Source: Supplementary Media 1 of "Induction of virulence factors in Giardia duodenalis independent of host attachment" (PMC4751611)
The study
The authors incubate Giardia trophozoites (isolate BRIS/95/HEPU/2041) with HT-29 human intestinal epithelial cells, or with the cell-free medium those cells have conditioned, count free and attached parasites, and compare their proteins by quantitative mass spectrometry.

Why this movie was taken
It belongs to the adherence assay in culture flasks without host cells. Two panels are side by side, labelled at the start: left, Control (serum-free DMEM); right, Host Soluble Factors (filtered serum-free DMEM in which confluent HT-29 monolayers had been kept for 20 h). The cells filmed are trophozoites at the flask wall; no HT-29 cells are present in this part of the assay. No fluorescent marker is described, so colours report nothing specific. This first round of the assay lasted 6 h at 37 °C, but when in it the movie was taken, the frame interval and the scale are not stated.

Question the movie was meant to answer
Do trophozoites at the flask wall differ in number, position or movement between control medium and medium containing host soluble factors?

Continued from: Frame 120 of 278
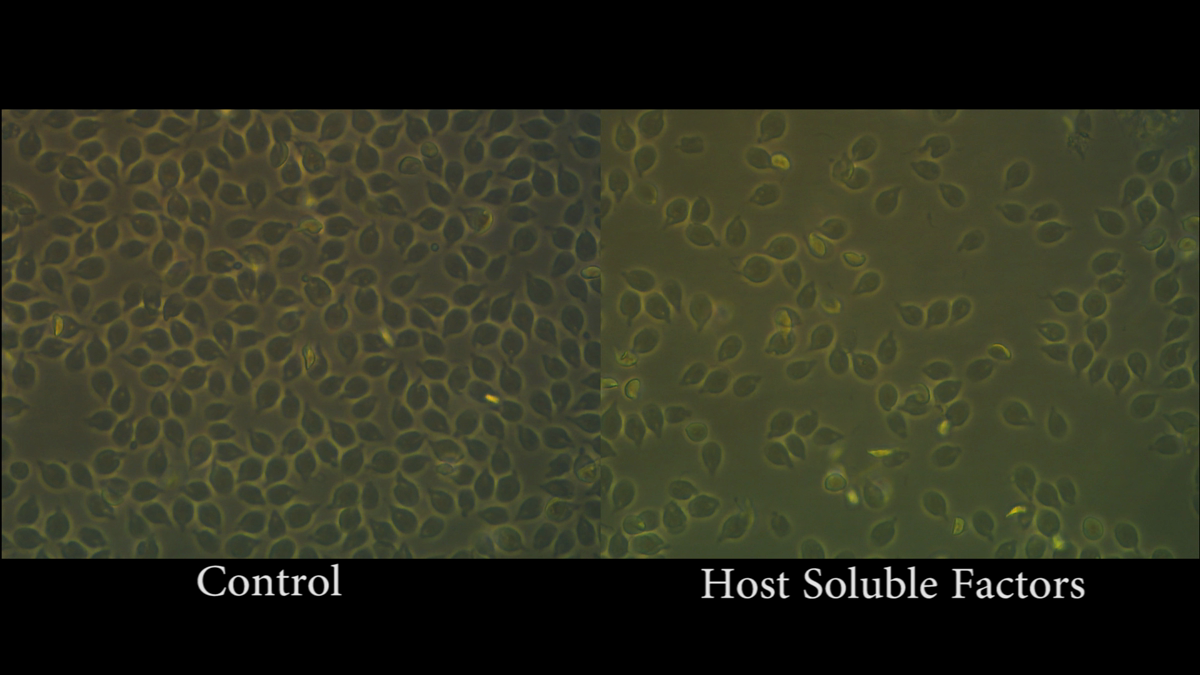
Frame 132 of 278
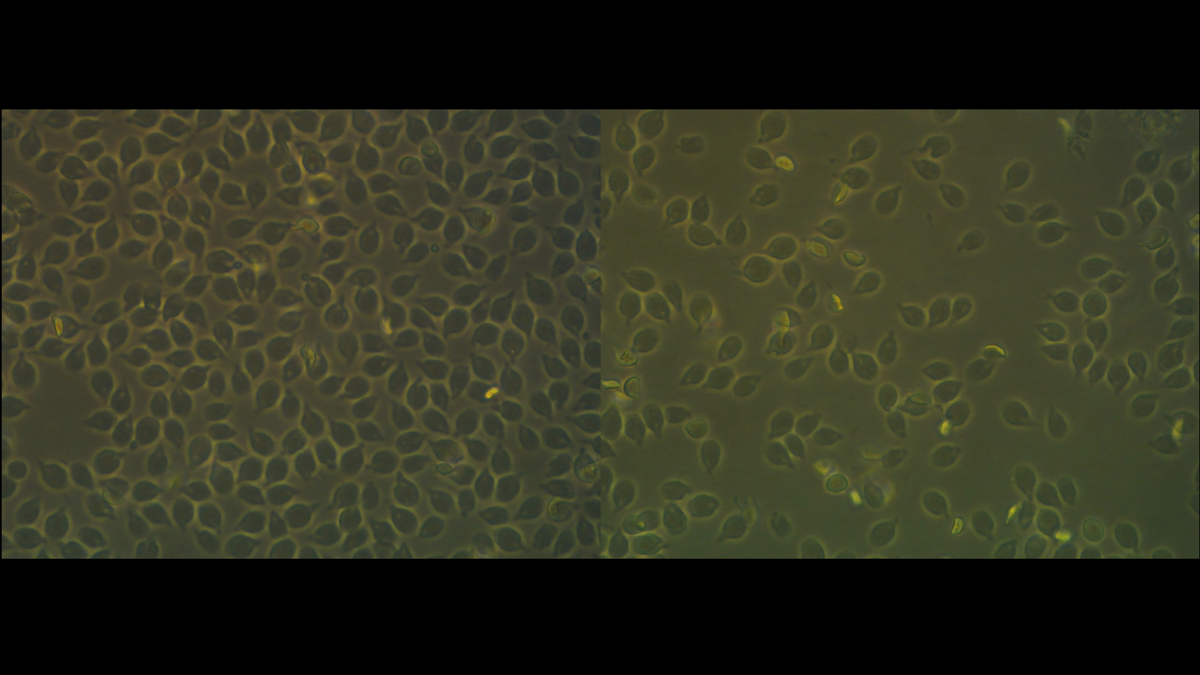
Loose trophozoites in host-conditioned medium are rolling through large angles close to the wall, and one flat cell is moving along it. In the right-hand group, the sliding teardrop turns its long axis and moves another third of a body length toward a neighbouring trio, flat throughout, so an attached cell can apparently change place without lifting off. Against the upper pair of cells, a rounded, face-on trophozoite gives way to a thin, refractile edge a little farther along. In the lower cluster, a bright edge-on cell becomes a pale, broader outline, and the flat teardrop partly beneath it stays put. A curled cell lying over the central group flattens into a narrow outline. These loose cells are probably turning without a full disc seal, driven by flagella that are not resolved here, although passive tumbling could look similar.

In control medium, a few refractile cells also tilt or shift slightly over the unmoved layer. All of this comes in one step after held frames, so it gives no turning rate. Attached number remains much lower in conditioned medium.

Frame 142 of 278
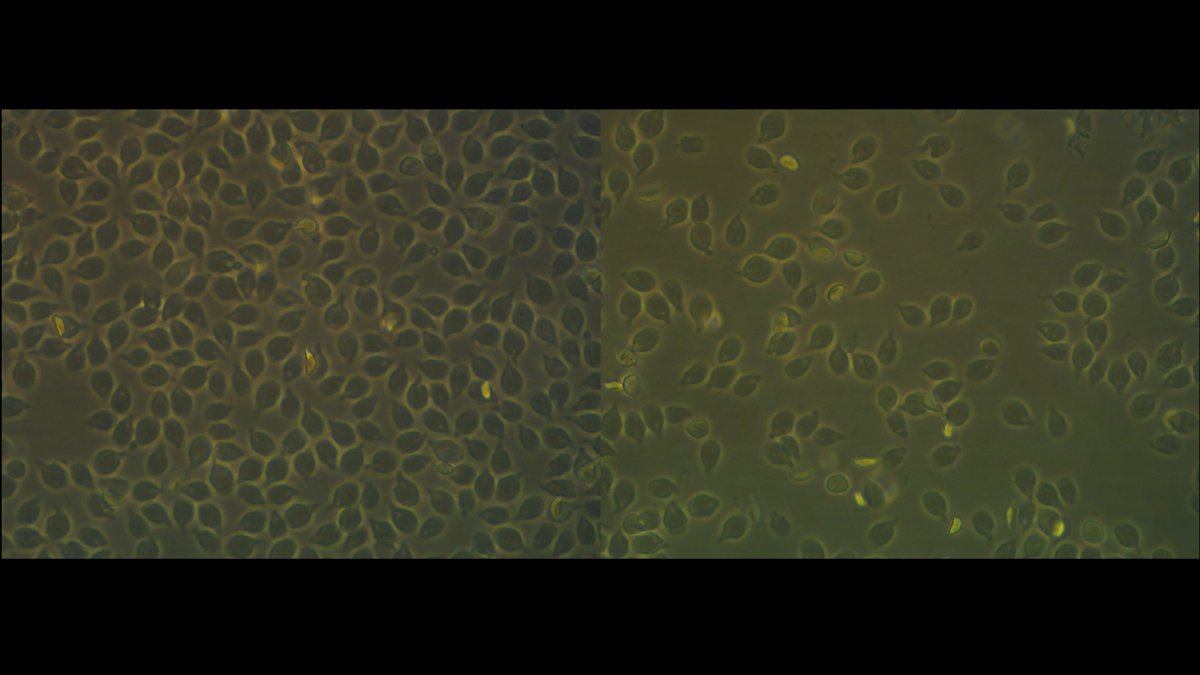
Flat, apparently gripping trophozoites in host-conditioned medium are turning and shifting on the wall. In the upper group of three, the lowest cell swings its long axis and tail by about 35 degrees while staying against its neighbours. It has rocked to and fro in earlier steps too, so this looks like pivoting on a loosened disc rather than tail bending alone; keeping one's place need not mean a locked grip. In the right-hand group, the gliding teardrop moves on another third of a body length and comes up against a trio. In the lower left, the newcomer and the cell beside it begin to overlap, so one is probably riding up onto the other.

Loose cells in that medium roll further. A crescent beside open wall becomes a small rounded outline, an edge-on cell near the upper pair gives way to a pale, broader one, and an out-of-focus cell appears by the lower cluster. In control medium, one bright edge-on cell turns upright and another sharpens among unmoved neighbours. Each panel changes once here, and only conditioned medium shows flat cells changing place.

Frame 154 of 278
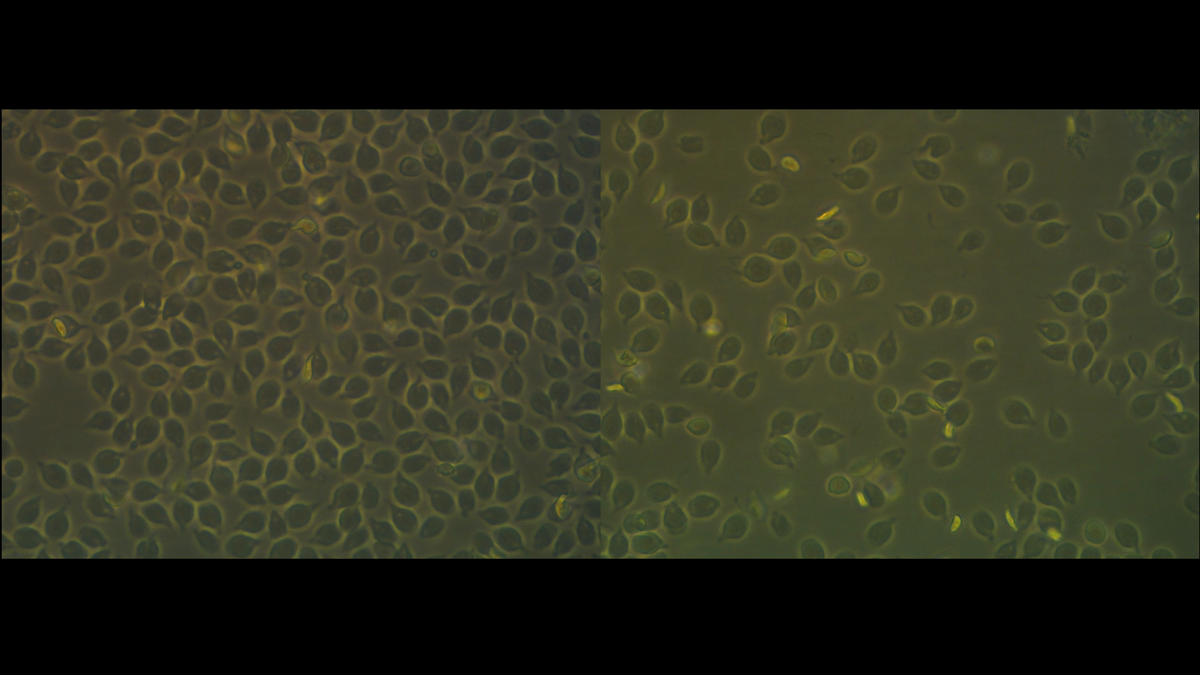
Loose trophozoites are rolling both ways in both media, from edge-on to face-on and back, over or beside cells that stay flat. In the control layer, a bright edge-on cell opens into a rounded, face-on outline at the same spot, and a tilted, wedge-shaped one becomes a paler, narrow form beside an unmoved neighbour. A blurred cell nearby fades, probably by leaving the focal plane.

In host-conditioned medium, a bright edge-on cell in the central cluster becomes a pale oval, while another edge-on cell appears just above that cluster, near where a faint rounded outline had been. A blurred cell comes into view over open wall, probably swimming or drifting. Turning face-on is not in itself settling, since these pale outlines lack the dark, flat look of attached cells.

The cell that pivoted in the upper trio swings back toward its earlier heading, rocking about its place without detaching. The teardrop that glided across the right-hand group now nests among a trio there, a move of more than one body length made while flat. In the lower left, two flat cells overlap so fully that one has probably climbed onto the other.

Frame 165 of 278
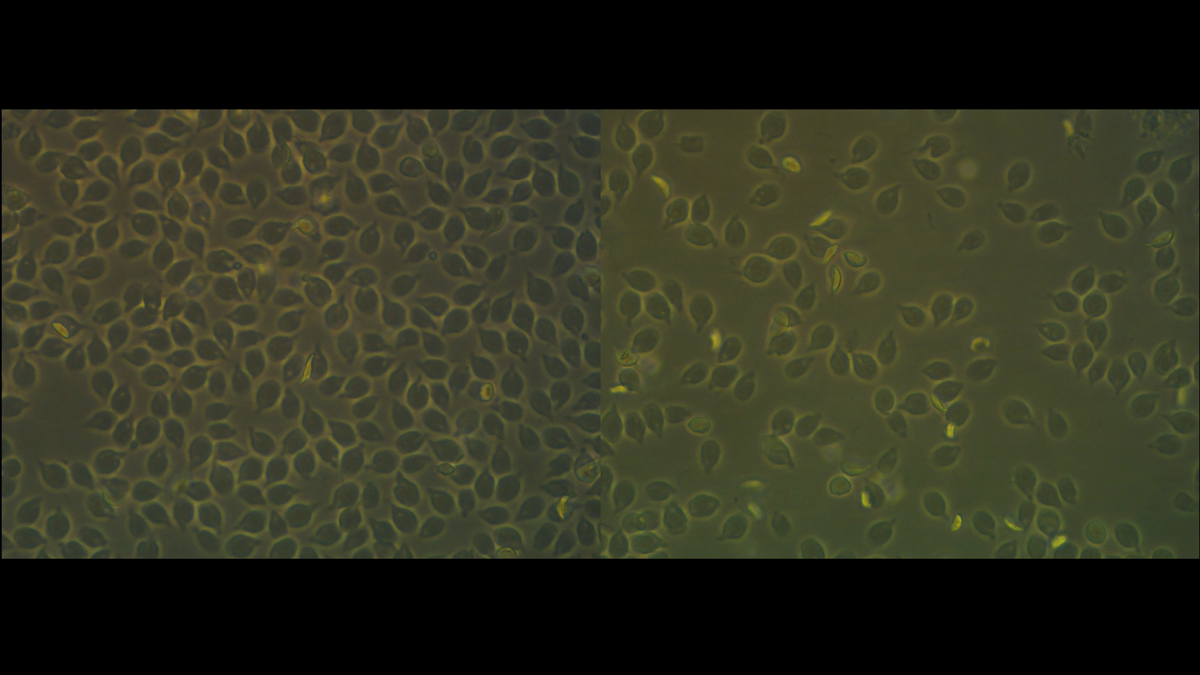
Loose trophozoites in host-conditioned medium keep rolling and shifting past cells that hold the wall. In the central cluster, the pale oval cell tips back to a thin, refractile edge, so turning face-on did not lead to settling there. A blurred bright cell beneath a flat teardrop comes to lie edge-on beside the next chain of cells, a short move that fits swimming or drifting just off the wall. In the lower cluster, a cell overlying an attached one rolls or moves away, exposing a flat teardrop that was not dislodged. In the lower left, a pale cell now lies displaced over its flat neighbour, as expected if it has lost the wall and is being carried over the other's back.

The rocking cell in the upper trio hardly turns this time. At the lower margin, a dark, flat cell moves farther into the field, probably skimming along the wall. In control medium, one rounded cell tilts where it lies, and blurred cells brighten or fade over an unmoved layer.

These changes come in single steps after held frames. The lower attached number in conditioned medium persists.

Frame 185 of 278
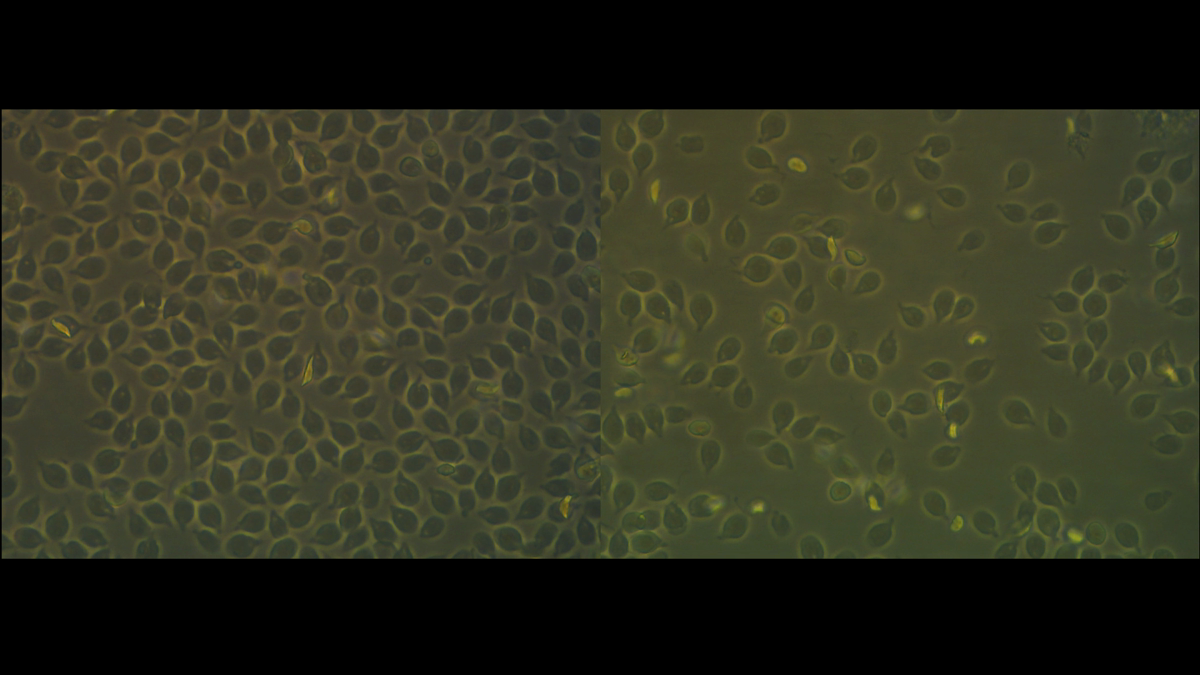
A flat trophozoite is letting go of the wall in host-conditioned medium. The lowest cell of the upper trio, which had rocked on the spot, first swings its tail straight away from its neighbours, then in the next step lies pale and slightly apart from them, with the dark, flat look gone. Its two partners hold. The likely cause is loss of the disc seal, though the disc is not resolved and nothing here shows why it failed. Another detachment completes in the lower left: the pale cell lying over a flat teardrop shifts sideways in two successive steps, uncovering it in place.

An out-of-focus cell passes a small attached group and moves on in the same direction over both steps, as a swimmer would, though drift is possible. Near the lower margin, a dark, flat cell moves inward over open wall, probably skimming before its disc seals. In the central cluster, an edge-on cell broadens into a darker outline, too blurred to count as settled.

In control medium, a rounded cell narrows to a faint edge and blurred cells fade or appear over an unmoved layer. The large difference in attached number persists.

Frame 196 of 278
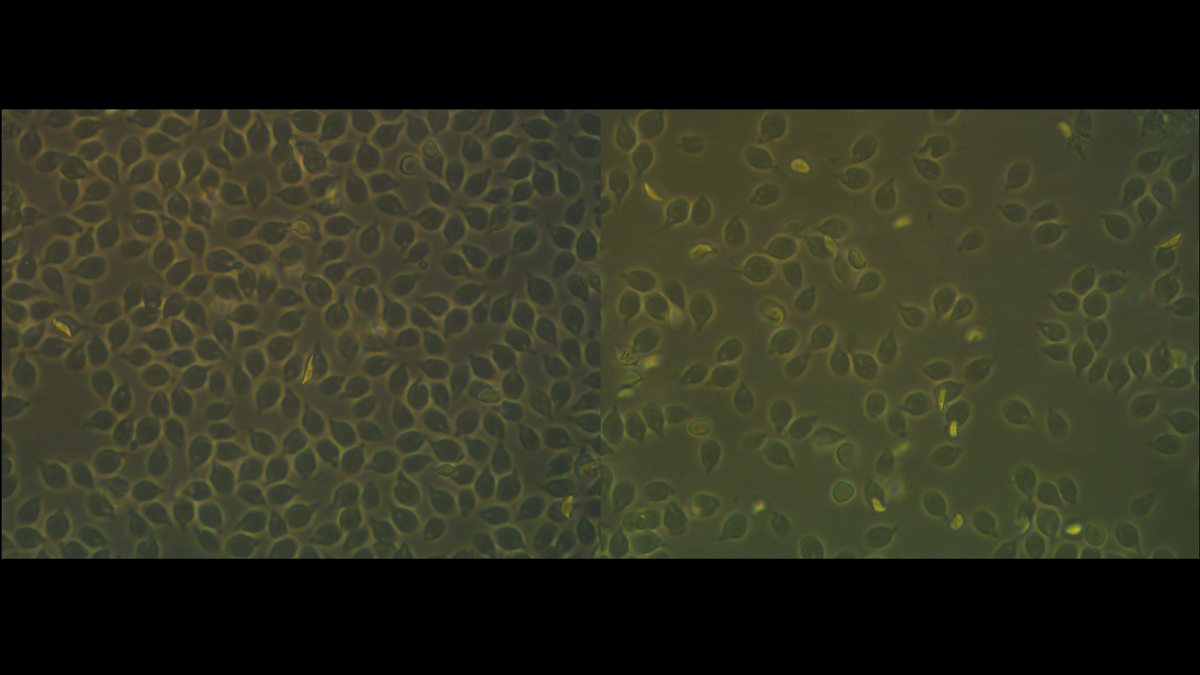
The trophozoite that let go of the upper trio in host-conditioned medium has now rolled onto its edge. It shows as a bright, tilted crescent over open wall, close to where it had been held and clear of its two former partners, which keep their places. Its detachment was therefore not a passing tilt within the group. Higher in the field, an out-of-focus cell shifts and sharpens into a thin edge as it turns, probably nearing the wall. Near the lower groups, a blurred cell is gone and a pale crescent lies close by, perhaps the same cell rolling into focus.

The flat-looking cell near the lower margin has moved again, by most of a body length, and still looks dark and flat. It has not settled in one place; skimming along the wall without a lasting disc seal fits better than free swimming, which would take it out of focus.

In control medium, a rounded cell narrows to a crescent in place and blurred cells shift over an unmoved layer. Attached number remains much lower in conditioned medium.

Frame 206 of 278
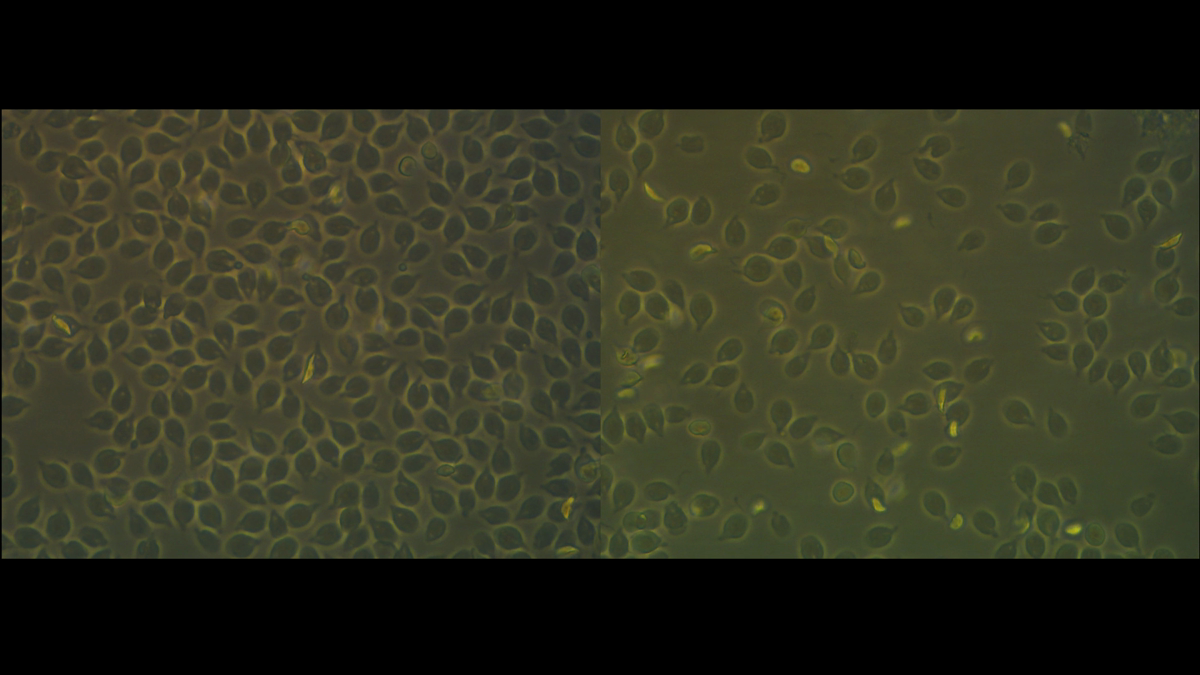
In control medium, loose trophozoites shift just above a layer that keeps its grip, and the one visible step comes at the end of the interval. A blurred cell over the middle of the packed layer fades from view, another nearby shifts slightly, and the flat teardrops beneath hold their places and headings. The loose cells have probably swum or drifted out of focus without dislodging the cells below. A thin, refractile cell also comes into view at the lower margin, and a rounded one toward the far side of the layer grows fainter, as expected if it tilts or lifts. The bright edge-on cell in the middle of the layer stays beside the same flat neighbour, so tilting has not led to departure there.

In host-conditioned medium nothing changes, not even blurred cells off the wall, so that panel is probably a held image and says nothing about motility. Its lower attached number persists.

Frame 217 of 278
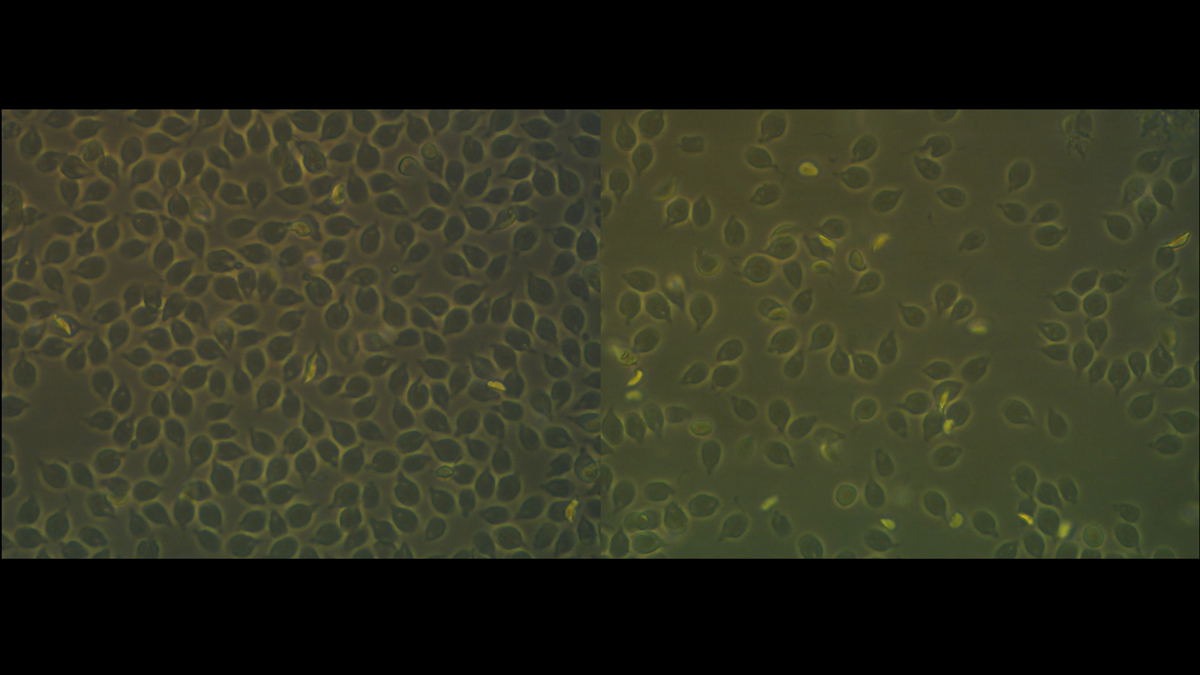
A trophozoite appears to settle in host-conditioned medium. Beside the group right of centre, a pale, dome-shaped outline comes in next to attached cells and in the following step is a dark, flat teardrop against them, as expected if its disc came down onto the wall, though contact is not resolved and it must hold to count.

Flat cells are also pivoting. One beside the lower-left pair swings its tail the same way in two successive steps, and another near the upper field turns from upright to nearly sideways, also over both steps. Each shifts only slightly, so a loosened or partial disc grip that still resists detachment fits. In the same group as the newcomer, a flat cell turns and draws away from its neighbour, becoming rounder. Most attached cells keep their headings.

Loose cells keep rolling. A rounded, face-on cell near the lower group tips edge-on, then becomes a pale curved outline, and the cell that left the upper trio rolls from a tilted crescent to a rounded form slightly farther off. In control medium, a pale, face-on cell within the packed layer becomes a bright edge at about the same spot, and its neighbours hold.

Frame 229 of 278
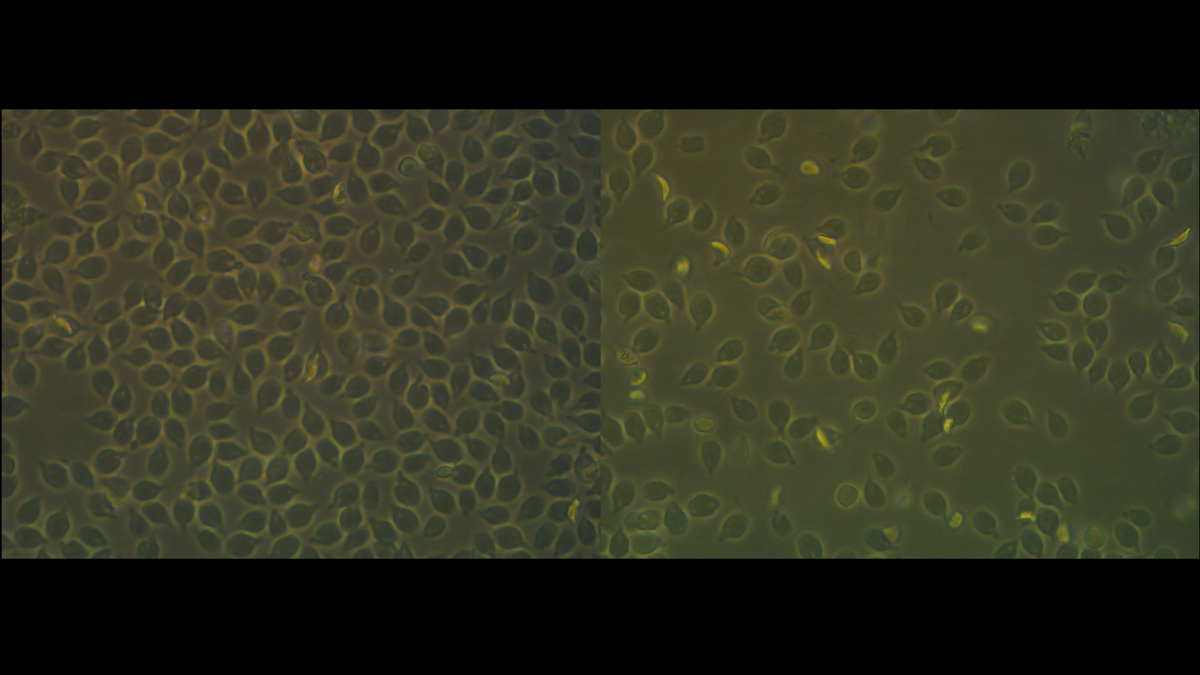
Loose trophozoites in host-conditioned medium keep rolling through large angles, and several that lay face-on or curled now stand on edge. Beside the upper groups, a curled outline becomes a bright crescent, and another bright crescent appears close to where a faint tilted cell had been. Near the lower-left margin the turn runs the other way, with a bright edge opening into a rounded outline. These cells barely travel, so they are probably turning under flagellar power without a disc seal, though tumbling remains possible.

A blurred cell has left a flat teardrop it partly covered, and the teardrop stays put: passing cells still do not dislodge attached ones. In the upper central group, a narrow pale oval becomes a darker, flat outline in place, a possible settling that must hold to count.

In control medium, a bright edge-on cell within the packed layer broadens into a paler form, and blurred cells appear over unmoved neighbours. Attached number remains much lower in conditioned medium.

